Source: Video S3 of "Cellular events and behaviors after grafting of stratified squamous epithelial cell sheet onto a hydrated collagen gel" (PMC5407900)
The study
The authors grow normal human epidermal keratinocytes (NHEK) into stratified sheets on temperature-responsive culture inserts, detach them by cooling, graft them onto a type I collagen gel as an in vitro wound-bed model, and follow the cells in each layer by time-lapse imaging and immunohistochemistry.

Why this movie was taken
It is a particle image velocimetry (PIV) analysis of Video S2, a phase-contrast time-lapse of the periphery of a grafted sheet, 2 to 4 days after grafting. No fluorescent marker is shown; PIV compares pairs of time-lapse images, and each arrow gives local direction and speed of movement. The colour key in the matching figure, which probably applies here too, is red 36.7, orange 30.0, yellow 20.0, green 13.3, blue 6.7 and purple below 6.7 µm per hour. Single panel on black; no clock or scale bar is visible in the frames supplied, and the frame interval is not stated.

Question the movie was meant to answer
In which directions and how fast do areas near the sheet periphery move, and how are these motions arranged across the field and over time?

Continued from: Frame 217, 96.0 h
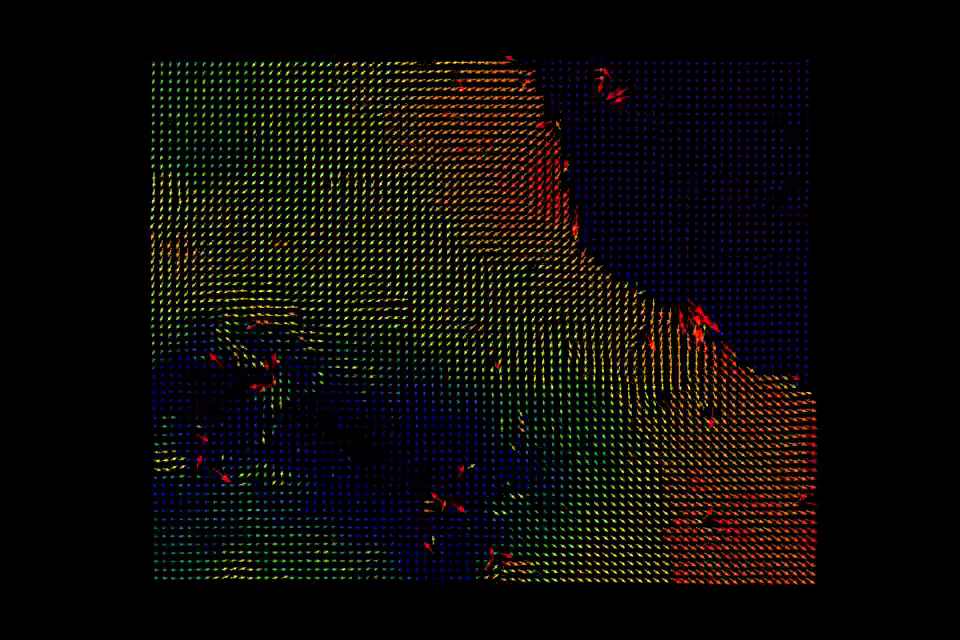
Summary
Grafted keratinocytes move as a mechanically coupled sheet: crawling on collagen probably supplies traction, and junctions pass pull and movement between neighbours. From 48 to about 60 h the sheet advanced as one oblique stream, mostly at 20 to 37 µm per hour, including tissue far behind the front; a thick ridge, visible in the companion phase-contrast recording, separated a deep fast zone from the front's fast belt. From about 63 h deep tissue slowed to roughly 7 to 13 µm per hour while cells nearer the front stayed fast. The slow domain passed downstream at roughly 100 µm per hour, faster than any cells moved, and tissue behind it recovered, widely by 78.7 h.

Coordination then broke into regional flows. A swirl emerged beside the upper margin and became a complete vortex by 84 h as the lobe's advance faded. Its core reached the free edge by about 87 h, and the lobe then streamed inward, its margin receding roughly 240 µm from 89 to 96 h. By 96 h the upper half was retreating while the lower bulge still moved outward at about 35 µm per hour, with a slow deep core sheared between opposite flows. Contraction, inward crawling or loss of grip could explain the retreat; velocities alone cannot separate them.

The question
The movie answers clearly how motion is arranged and partly how fast it is. At 48.0 and 55.8 h, neighbouring areas move nearly in parallel, obliquely outward, mostly at 20 to 37 µm per hour. At 70.7 h, a slow, disordered interior lies behind a fast front. At 78.7 h, swirling flow beside the upper margin contrasts with fast outward flow in the lower bulge. At 96.0 h, inward, outward and nearly still regions coexist. Directions and patterns agree with independent tracking of the companion recording. Speeds are approximate: the colour key is assumed, its top class may hide faster motion, map speed relative to tracking varies by up to about a fifth between maps, and each map is generally held for about 1.3 h. Layer identity, forces and causes remain unanswered, and this is one field.

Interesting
1. Slowing and recovery travelled through the interior from about 66 to 78 h at a steady pace of roughly 100 µm per hour, several times faster than the cells. This fits a signal passing between cells better than a sliding layer. Mechanical waves in other epithelia run backward from the front (PMC5990758), and ERK waves travel against cell movement (PMC7892579); this one ran downstream, largely along the margin, so neither maps on simply. Confidence: high for propagation, low for mechanism; the later stall ended in reversal. Test: an ERK reporter with traction microscopy, and ERK or myosin inhibition.

2. A vortex preceded the upper lobe's retreat, while the lower bulge kept moving outward. Strong coupling with a weak local outward cue might let edge cells circulate, then reverse. Confidence: high for the sequence, low for cause. Test: traction microscopy, adhesion and myosin imaging, and mild myosin or cadherin inhibition, across several grafts.

3. Abrupt speed steps at 55.8 h and, near the upper margin, at 70.7 h lay beside the thick ridge, which moved more slowly than fast tissue around it. By 74.7 h the step near the upper margin had moved away from the ridge. The ridge may act as a heavy or stiff band that shapes flow, perhaps the original rim of the graft. Confidence: high that ridge and early steps coincide, low for its identity and effect. Test: sections or three-dimensional imaging of the ridge, mosaic nuclear labelling of basal and upper cells, and grafts with the rim trimmed.

